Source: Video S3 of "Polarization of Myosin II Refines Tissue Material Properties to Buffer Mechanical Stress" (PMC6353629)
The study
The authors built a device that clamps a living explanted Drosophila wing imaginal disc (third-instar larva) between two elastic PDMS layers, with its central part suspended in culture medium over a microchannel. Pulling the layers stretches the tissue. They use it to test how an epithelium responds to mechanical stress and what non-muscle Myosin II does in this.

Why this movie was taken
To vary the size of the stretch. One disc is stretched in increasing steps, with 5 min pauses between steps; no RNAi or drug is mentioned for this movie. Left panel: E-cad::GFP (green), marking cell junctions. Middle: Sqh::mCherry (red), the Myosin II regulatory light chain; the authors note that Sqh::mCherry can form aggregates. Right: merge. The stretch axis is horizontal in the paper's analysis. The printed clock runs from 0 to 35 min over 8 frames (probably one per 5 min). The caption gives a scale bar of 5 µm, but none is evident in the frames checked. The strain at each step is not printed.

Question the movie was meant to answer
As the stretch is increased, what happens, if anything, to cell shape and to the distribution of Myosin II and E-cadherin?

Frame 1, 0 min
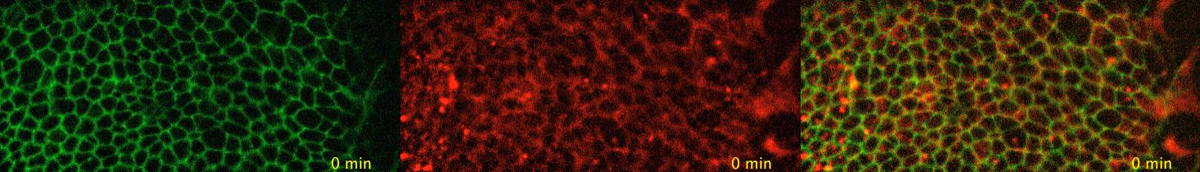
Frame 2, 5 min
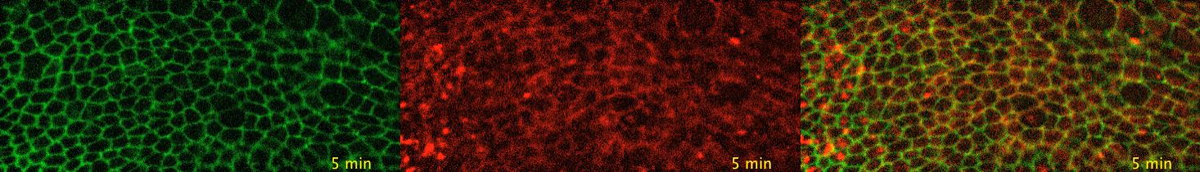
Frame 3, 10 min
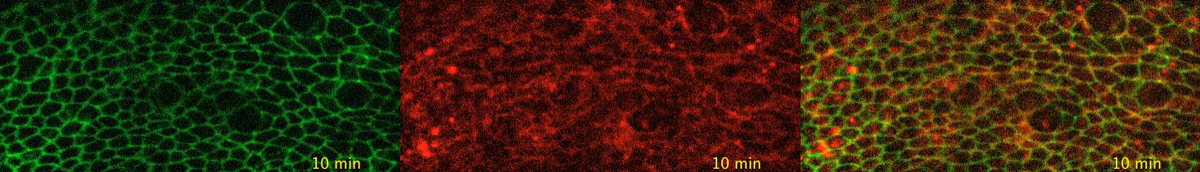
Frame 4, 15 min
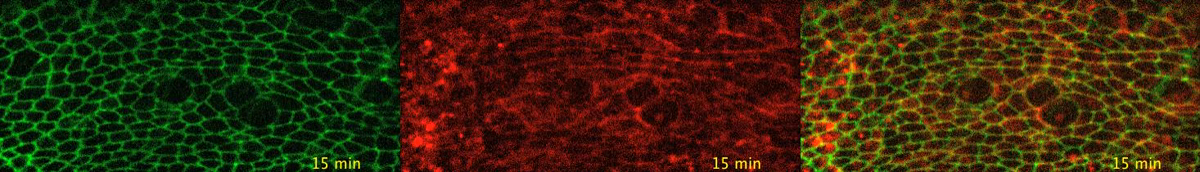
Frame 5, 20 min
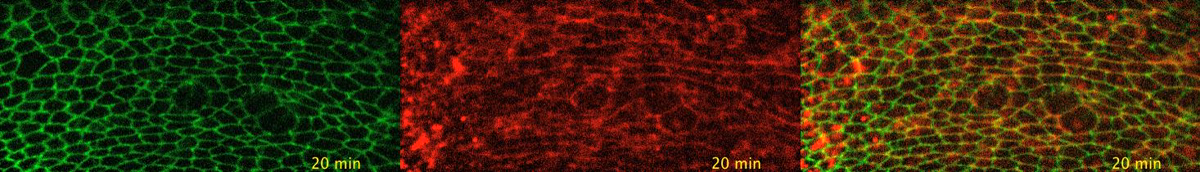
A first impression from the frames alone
Local strain differences give a partial time-matched control for Myosin polarity. Seen: at the same elapsed time, the aggregate-rich side lengthens and elongates less, and Sqh lines appear there mainly at 30 to 35 min, whereas they are clear at 15 min in the far half. Both regions shared the same clock and culture. Inference: local strain, rather than elapsed time alone, may set when Myosin polarises. Regional identity, focal depth and bright aggregates remain alternatives.

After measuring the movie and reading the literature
Uneven stretch does not separate strain from time
In one fly wing disc stretched in steps, the aggregate-rich side stretches less and its myosin lines may appear slightly later, but the two sides cannot be told apart by the end, so the movie cannot show whether each cell's own strain, elapsed time or shared tension sets the myosin bias.

What this movie cannot supply comes first: a second disc, steps decoupled from time, a reversed strain gradient, or a tension measurement. The cause of any regional difference is therefore untested, and everything below concerns one disc.

A wing disc is pulled in steps and Myosin II gathers on junctions lying along the pull. The first reader saw that the side rich in bright Sqh aggregates stretches less and gains Myosin lines later, and proposed that this separates local strain from elapsed time.

The strain difference is seen. Tracking the E-cad pattern gives a cumulative log strain of 0.31-0.37 on the aggregate side and about 0.49 further along by 35 min. It is small beside the rise shared by the whole field.

The Myosin lag is suggestive. Far minus left excludes zero in 1 of 8 frames, and in 0 of 8 once tissue is tracked or Sqh is divided by E-cad. On its side are a weak pooled gradient across the field, background-subtracted ratios at 10-20 min, and line anisotropy, in which left Sqh overtakes E-cad only at 30-35 min. But E-cad lines also become more horizontal as cells flatten, and aggregates crowd the left.

By 35 min the sides cannot be told apart (0.295 and 0.302), though the interval, -0.23 to 0.10, is too wide to prove equality. Near the right edge the bias falls late to 0.066, which no simple strain or time rule predicts; poor segmentation there may be the reason.

Across 4841 junctions, raw Sqh bias does not follow local elongation or strain within a frame, although an injected elongation effect of the pooled size was recovered. Against this, E-cad bias falls with elongation, and Sqh divided by E-cad does follow elongation within frames (0.173, CI 0.030-0.266). The answer depends on normalisation. Local strain, step with time, and shared tension (my inference) all remain open.

The paper already reports the main biology. Fig. 2G-K shows this series and plots polarity rising with strain, aspect ratio and stress. Time alone is largely answered there: polarity emerges within minutes of one stretch, is lost on release and declines over hours of held stretch. The embryo literature has a stronger regional comparison, with strain rate. None of the 5 other movies can test repetition. What is left as new is one inconclusive within-disc comparison, so the score is low.

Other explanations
Cause is untested for all of these.
1. Each cell's local strain sets polarity (first reader). For: Sqh/E-cad within-frame elongation slope .173; x-gradient .035; early lag. Against: raw Sqh within-frame slopes null or negative; left and far not distinguishable at 35 min at elongation .43 and .89. About 30%.
2. Shared tension along the pull (inference: regions in series carry similar force). For: late convergence; the paper's ablation that releases tension removes polarity. Against: no tension map; early lag, x-gradient, Sqh/E-cad slope and the late fall at x>300 are not predicted. About 35%.
3. Time in culture alone. For: time and step are confounded here and time absorbs the raw strain effect. Against: in the paper polarity emerges within minutes of one stretch, is lost after release and declines over 200 min of held stretch. About 7% as sole cause.
4. Aggregates, haze and focus hide early left-side lines. For: aggregates concentrate at the left; the paper excluded samples mostly because of them. Against: left bias stays low at 10-15 min after masking. May explain much of the visual lag; about 35%, not exclusive.
5. Cell-shape geometry makes horizontal lines. For: E-cad line anisotropy also rises (x=200-300: .05 to .35; Sqh .05 to .57). Against as full cause: E-cad intensity bias stays near zero in most regions, and Sqh anisotropy overtakes E-cad.

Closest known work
Nearest opened: PMC6353629 (source). Same experiment, apparently the same movie; polarity scales with whole-image strain, aspect ratio and stress. Left as new: only a within-disc regional comparison, which is inconclusive here.
PMC9672098 (opened): in Drosophila embryos junctional myosin recruitment rate correlates with local strain rate, by region. Same use of spatial strain differences; differs in tissue, in strain RATE, and is better powered (400 junctions measured, 4 embryos).
PMC11081494 (opened): an orthogonal pull in the embryo germband gives no significant change in Myosin II planar polarisation; contrary case, other tissue.
PMC3808387 (opened; no passages on myosin, anisotropy or heterogeneity): stretching wing discs raises proliferation.
PMC10022687 (not opened; abstract): Myosin II recruited and stabilised at compartment boundaries.

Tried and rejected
Image-fixed regions alone: tissue slides through the field (x=200 to 292), so redone in tracked coordinates. Right edge x>340: left out of regressions (E-cad fades, segmentation fails), but its falling bias is reported. Masking matters little: unmasked strain slope with time .028. Sqh line anisotropy alone: rejected as a Myosin measure because E-cad anisotropy also rises, and aggregates were not masked in it. Misregistration: 0-2 px, correlation changes 0.02 or less. Saturation: at most about 0.5% of pixels. Null checked by injected effects. 'Same final bias' from my first draft was narrowed to 'not distinguishable'.

